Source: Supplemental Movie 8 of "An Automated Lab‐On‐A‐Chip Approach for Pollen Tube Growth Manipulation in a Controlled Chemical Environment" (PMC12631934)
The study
The authors grow single lily (Lilium longiflorum) pollen tubes in a microfluidic chip. Tubes leave a pollen grain loading area through growth fingers and enter a main channel (400 µm wide, 35 µm high), where co-flowing streams of growth medium with different calcium concentrations meet at laminar interfaces.

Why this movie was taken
It shows the brightfield tracking software used to analyse manually controlled experiments. Single brightfield panel, no fluorescent dye; interfaces can appear as faint lines because the media differ in refractive index. The white box and the text ("Ellipse Tracker", frame number, FPS) are added by the software; FPS is not a real-time clock. The matching supplementary figure uses optimal medium (130 µM calcium) against calcium-rich medium (7.5 mM); that this is the same recording is likely but not certain. Experiments were generally recorded at one frame every 3–5 s; this movie's exact interval and scale bar are not given.

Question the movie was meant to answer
Can software follow the tip of a growing pollen tube in brightfield, and what do the tip's position and growth direction do over time near a calcium interface?

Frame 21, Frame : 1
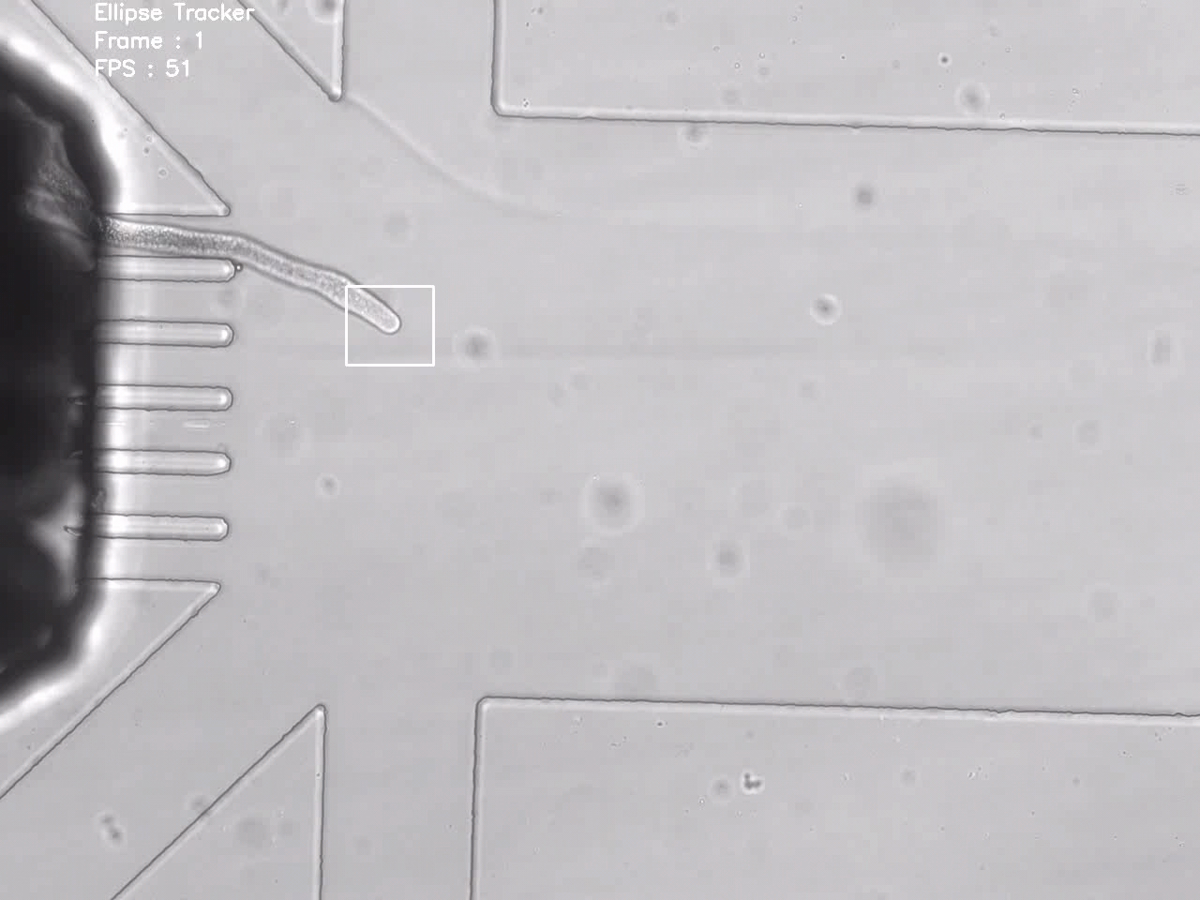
A single lily pollen tube, one cell extended from its grain, has left the crowded loading area through the outermost gap beside the growth fingers and entered the open channel. Such a tube elongates only at its apex. In pollen tubes generally, actin-driven streaming carries vesicles forward, exocytosis adds soft methyl-esterified pectin and membrane there, and turgor stretches this wall while the flanks stiffen as calcium crosslinks de-esterified pectin (PMC7569787). Calcium entering at the tip also sustains a cytosolic gradient that regulates actin and secretion, so external calcium can affect both wall mechanics and polarity. The experiment asks whether growth rate or direction changes when the apex meets a different calcium level.

The tube looks intact and polarised: its shank is densely granular with organelles, its dome is smooth and paler, consistent with a vesicle-rich clear zone, and its width is nearly uniform. Because the shank does not grow, its gentle bends record earlier steering; after leaving the gap the tip turned obliquely toward the channel midline. The opening card gives 130 µM calcium for the middle streams and 7.5 mM for the side streams. A faint line from the inlet corner marks the edge of one side stream. A weaker streak about 10 µm beyond the dome's far flank has the mirror-image contrast, so it is probably the opposite edge, with the tube in optimal medium and calcium-rich medium beyond. One frame cannot show whether the tube is growing.

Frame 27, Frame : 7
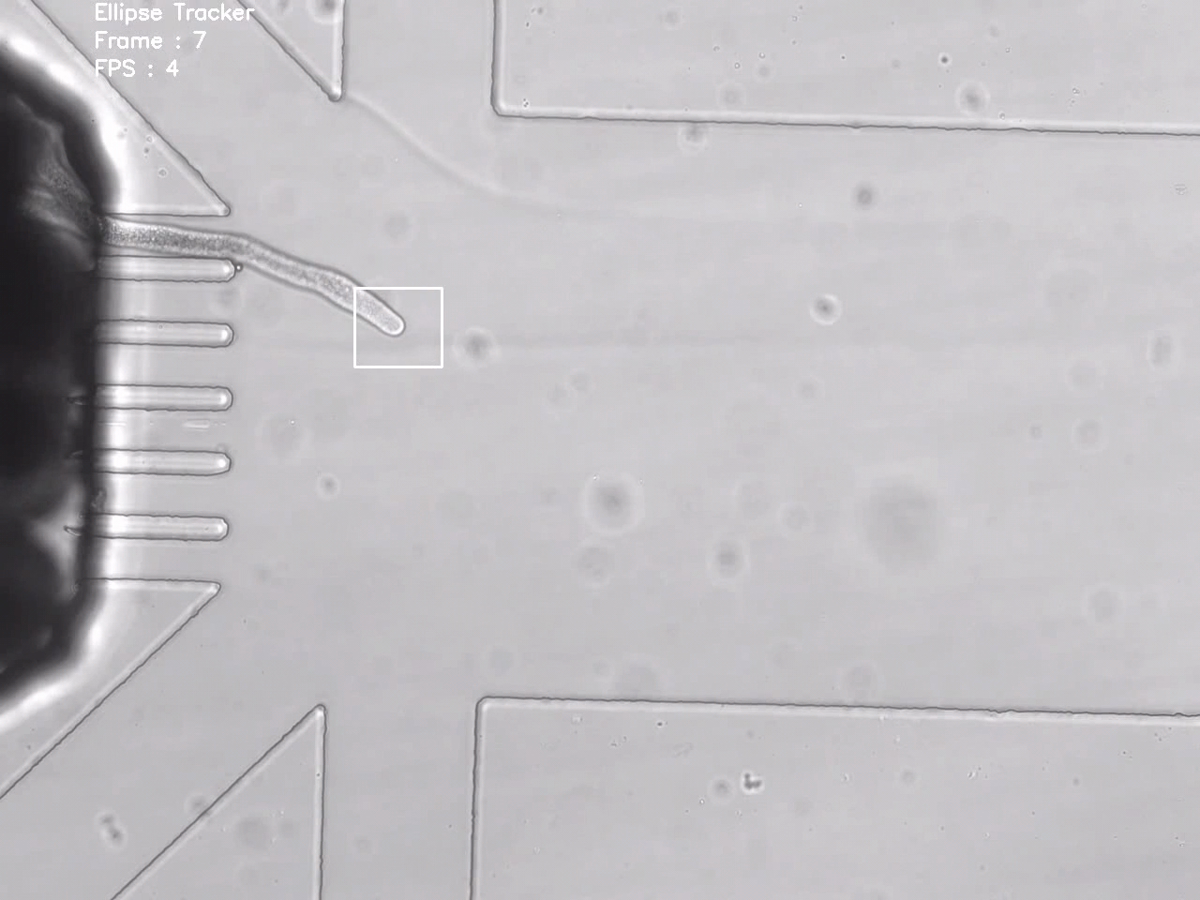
The pollen tube is alive and elongating: its dome has crept forward by only a fraction of a tube diameter, while the bends in the shank stay where they were, as expected if new wall is added only at the apex. Taking the 400 µm channel as a ruler, the advance is roughly 3–4 µm. The opening card's 30-fold speed-up would mean about 3 s per frame if the movie plays at 10 frames per second, giving about 0.2 µm/s, within the usual range for lily. The playback rate is an assumption.

The tip keeps its oblique heading and its smooth, rounded shape, so secretion is probably still centred on the pole, with turgor stretching the newly deposited pectin. The changing granular texture in the shank fits organelle streaming.

The presumed calcium interface moves faster than the cell: within about six frames it swings some 3–8 µm toward the tube, through a small change in the co-flowing streams, and comes within a few micrometres of the dome's near flank without reaching it. No turning is visible. The tip's exposure to the calcium-rich stream therefore depends on flow as well as on growth.

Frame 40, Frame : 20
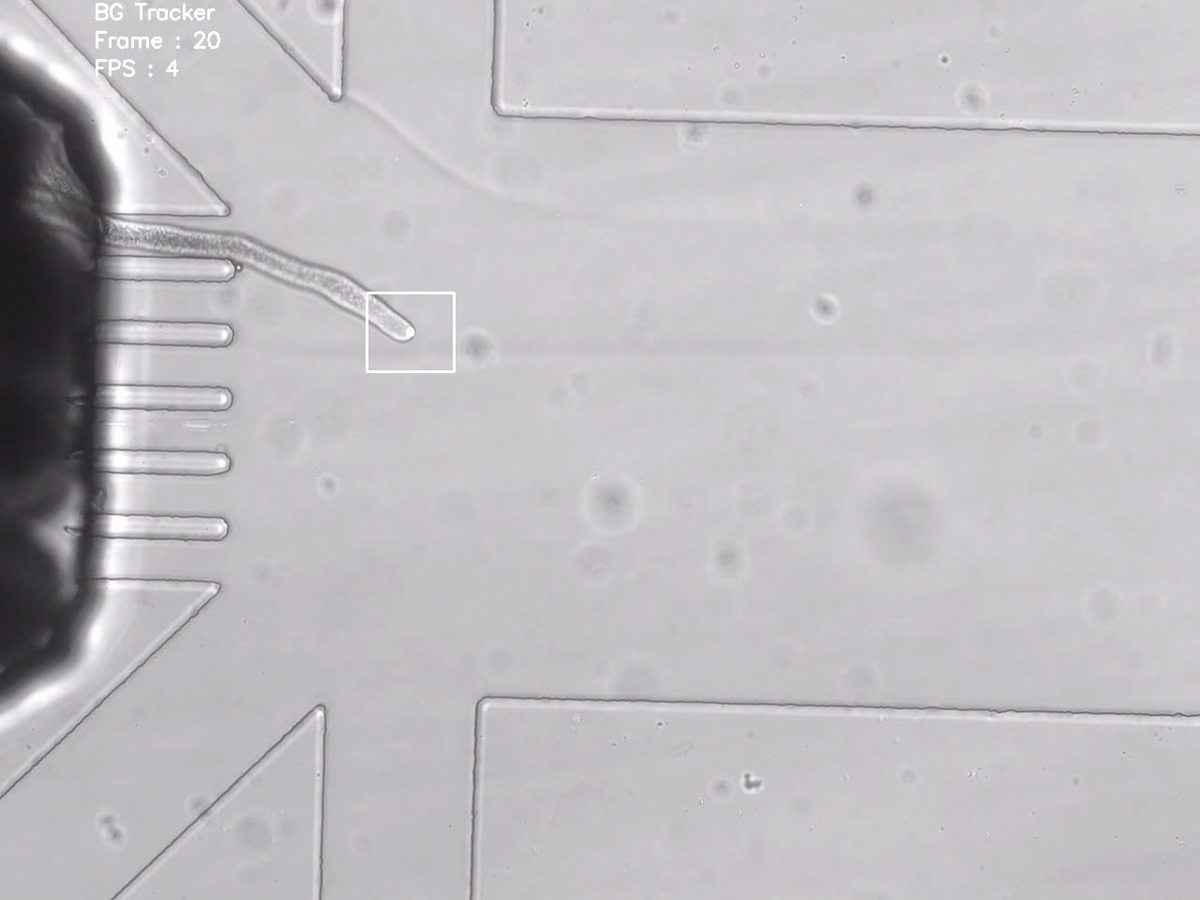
The pollen tube keeps elongating steadily along the same oblique path. Its apex has advanced by about half a tube diameter, roughly 7–9 µm with the channel as ruler, while the older bends have not moved. That is about 0.6 µm per frame, matching the earlier estimate, so the new interval supports sustained growth without a detectable pause or surge. Small growth oscillations, known in lily, would be too fine to resolve here.

The dome stays rounded and the newest tube is as wide as the older shank, so wall delivery and turgor-driven stretching are probably balanced: excess yielding would swell the apex, and premature stiffening would slow it. The bright dot at the pole appears with the tracker switch and is probably a software mark, not wall thickening or leaking cytoplasm.

The apex now lies only about half a diameter from the faint streak, presumably the interface, yet shows no turning. Either it has not met a sufficient calcium difference, or any response is still too small to see.

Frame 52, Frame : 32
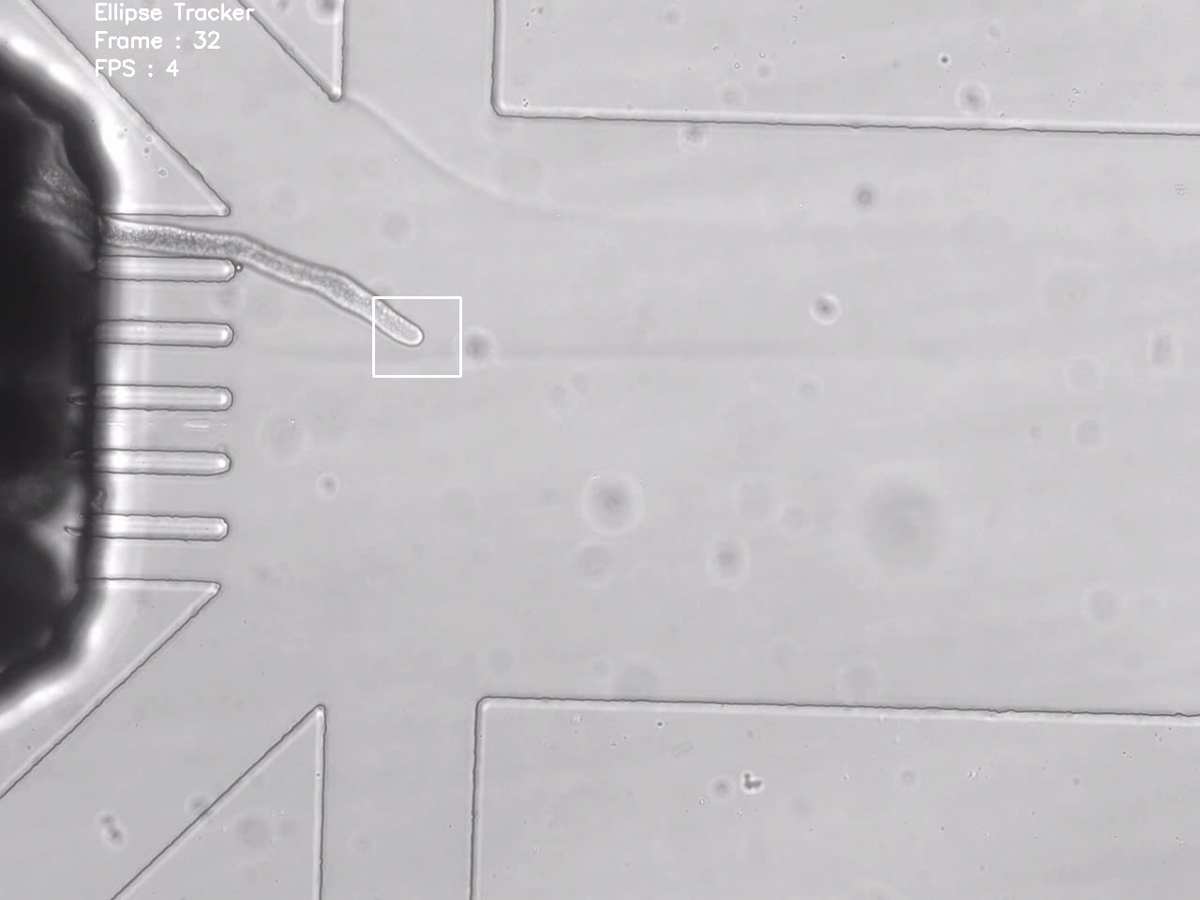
The pollen tube is still growing straight at an almost unchanged rate. Its apex has advanced another 6–7 µm, a third to a half of a tube diameter, or about 0.5–0.6 µm per frame. The new segment continues the oblique line of the older tube, so the site of secretion has probably not shifted to one side of the dome. A sideways shift in exocytosis or wall softening would skew the dome before it bent the path, and the dome remains rounded and even.

The lower flank of the apex now lies very close to the faint streak. If this is the calcium interface, diffusion would blur it, so the tip may already sense a shallow gradient across its width. Any such difference has not visibly slowed, swollen or turned the tube, though a small or delayed response could be missed.

The bright polar dot comes and goes with the tracking mode, supporting its reading as a software mark.

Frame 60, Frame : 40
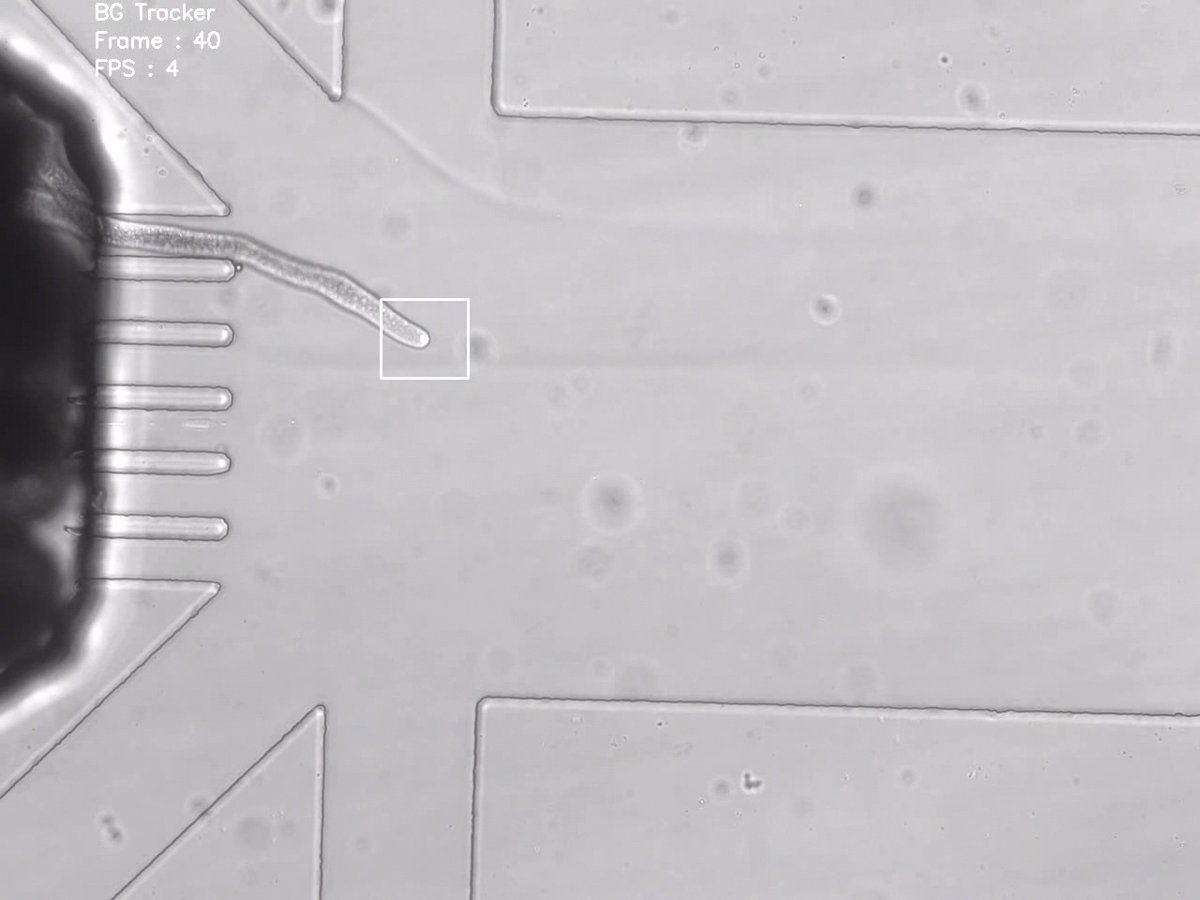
The pollen tube continues to elongate at much the same rate: the apex gains about 4–5 µm, less than a third of a tube diameter, or again roughly 0.57 µm per frame. The granular shank keeps its older bends, and the dome stays smooth and rounded, so turgor, wall delivery and wall stiffening are probably still in balance at the pole.

The latest advance may be slightly more aligned with the channel axis than the tube behind it, but the difference is within measurement error over so short a step. It is not yet evidence of calcium-directed turning.

The presumed interface recedes about 4–7 µm, probably through another small change in the co-flowing streams, so growth toward it has not closed the gap: the dome's near flank is again roughly 7 µm short of it. Any calcium difference across the dome is therefore probably weak and fluctuating so far.

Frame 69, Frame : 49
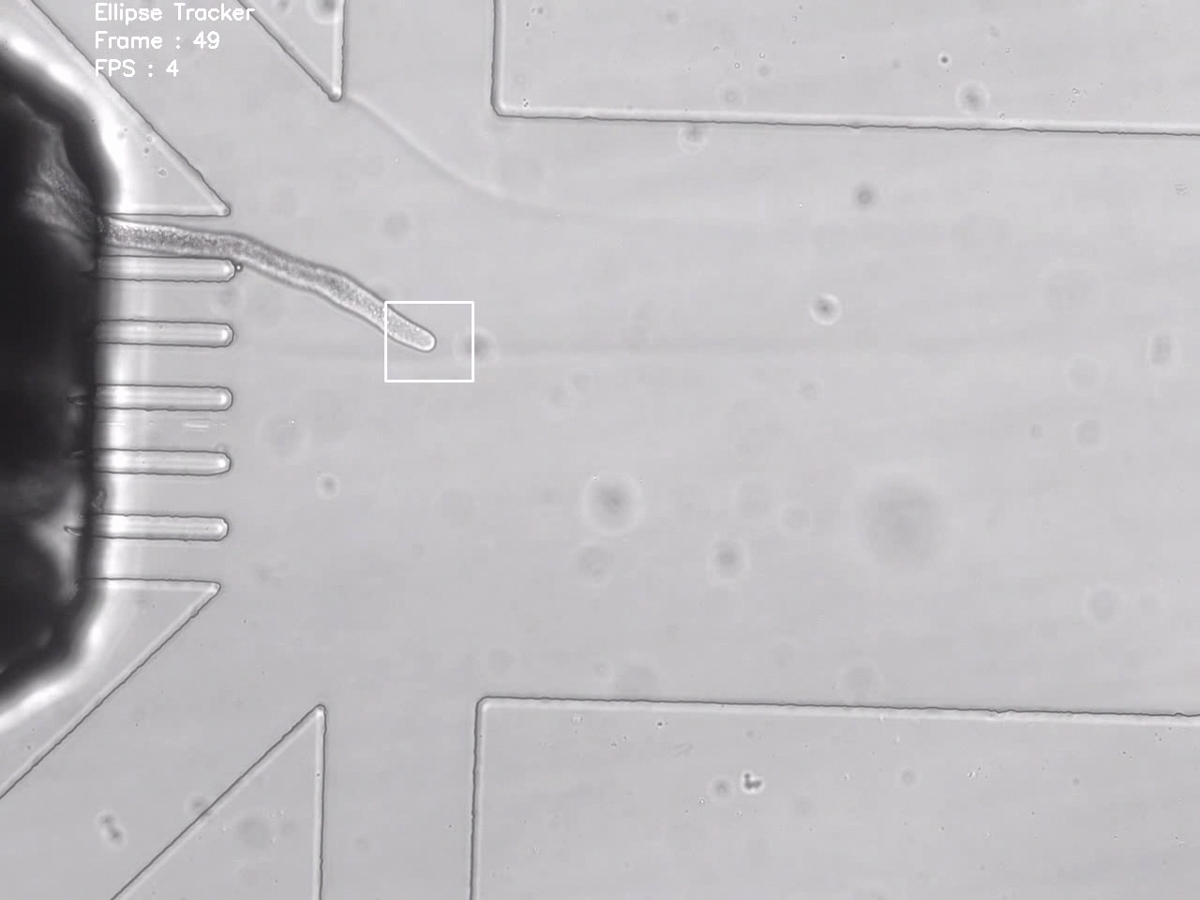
The pollen tube keeps elongating from its apex, but this time the interface moved toward the cell more than the cell grew toward it. The presumed interface shifts about 7–10 µm toward the tube in two steps: by about frame 45 it lies level with the dome's near flank, and in the last frame it jumps again to lie inside the dome's outline. The speed and extent of these steps along the channel fit small changes in the co-flowing streams.

The two flanks of the dome now probably meet different calcium levels, though diffusion would soften the step. More calcium on one side could stiffen pectin there or alter local calcium entry and secretion. Direction has not changed: the heading is still about 25° to the channel axis, and the dome stays rounded. The rate, however, begins to fall. The tip gains only about 4–5 µm, roughly 0.5 µm per frame, and the drop from 0.58 starts at about frame 43, close to first contact. Slower yielding of a stiffened wall or reduced secretion could explain this, but nothing here reports either directly.

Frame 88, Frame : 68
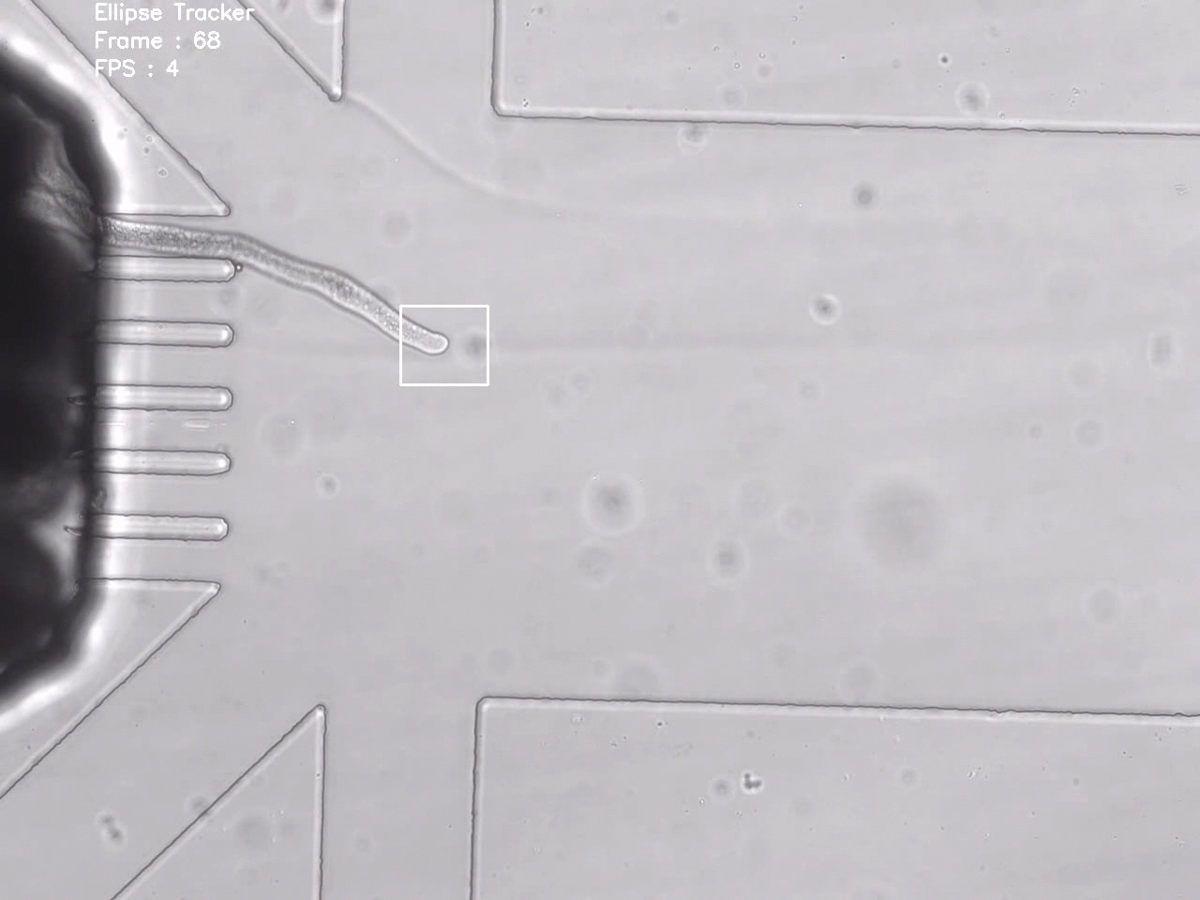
The pollen tube is now steering: its apex has swung from the oblique path to run along the channel axis, and very slightly past it, beside the presumed interface. It held its old heading until about frame 54, some ten frames after first contact, then turned by roughly 30° within another ten or so. The older shank stays put, leaving a shallow bend just behind the dome, which points to redirected apical growth rather than flow pushing the cell sideways.

The interface moved still farther in, lying level with the middle of the dome from about frame 52, so contact was long and covered half the growing wall. Growth also slowed: over 19 frames the apex gains only 8–9 µm, about 0.45 µm per frame, a fifth less than before contact. The dome remains rounded, so the cell is slowing and turning, not arresting.

The zone of greatest secretion and wall yielding has probably shifted toward the flank facing away from the interface, with the interface-side wall tracing the longer outer curve. If the far stream is the calcium-rich one, stiffer pectin or altered calcium entry on that side could cause both the avoidance and the slowing. The timing fits, but in one tube spontaneous wandering remains possible.

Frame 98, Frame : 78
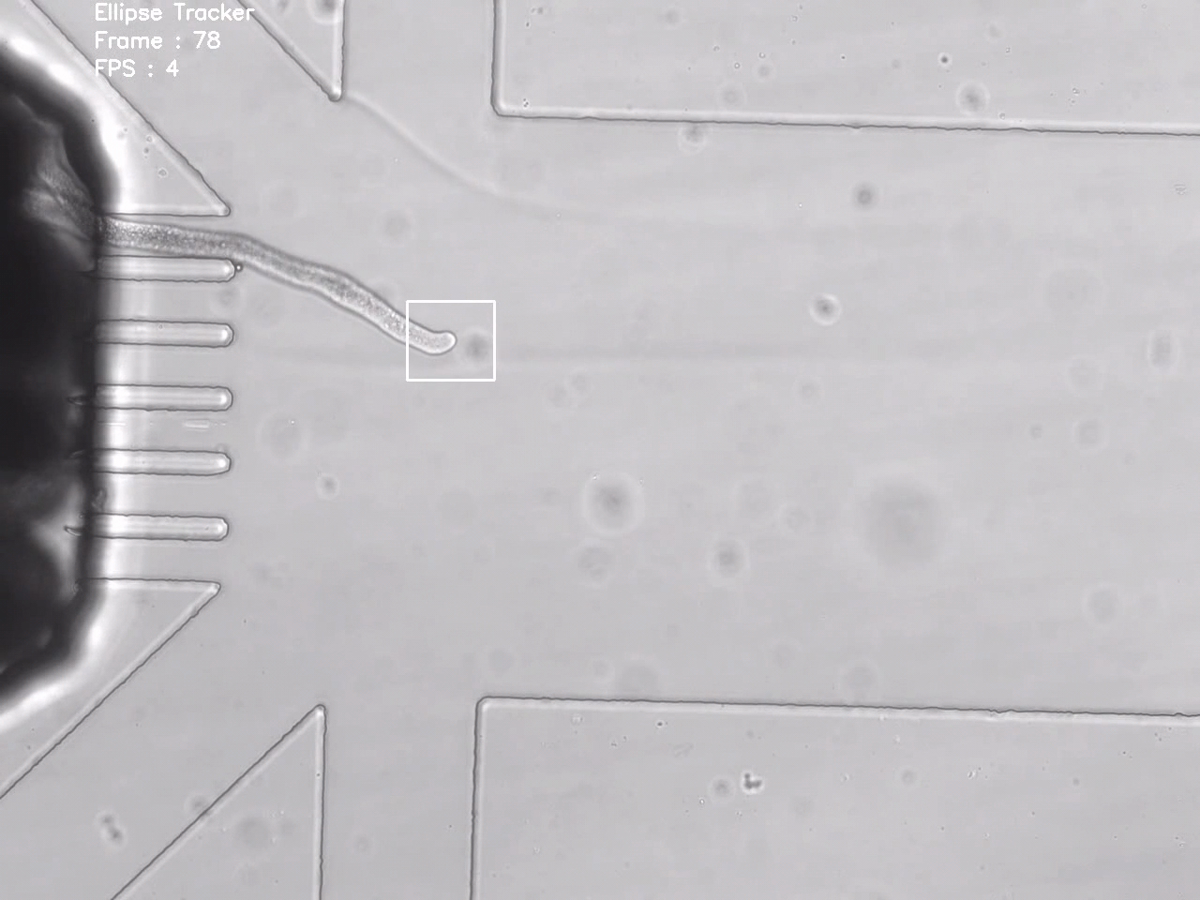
The pollen tube turns further and regains speed: its apex has passed the channel axis and now advances about 20° away from the presumed interface, reversing the earlier oblique approach. It gains about 5–6 µm, roughly 0.55 µm per frame, so the slower growth seen during contact has largely recovered, from about frame 72. The shank keeps its older bends, while the bend just behind the dome has sharpened into a shallow hook, as expected if the secretion and wall-yielding site moved toward the flank facing away from the interface.

The interface has meanwhile drifted about 5–7 µm away, mostly in the last few frames, and now runs along the outer edge of the hook, leaving the dome just clear. Recovery as contact ends suggests that the calcium-rich stream itself had been holding growth back, perhaps through wall stiffening or altered calcium entry. The turn outlasts the closest contact, so the cell may be responding with a lag as calcium entry, actin and exocytosis reorganise.

This strengthens the case for avoidance of the far stream, though spontaneous wandering is still possible. The dome keeps its width, so there is no swelling.

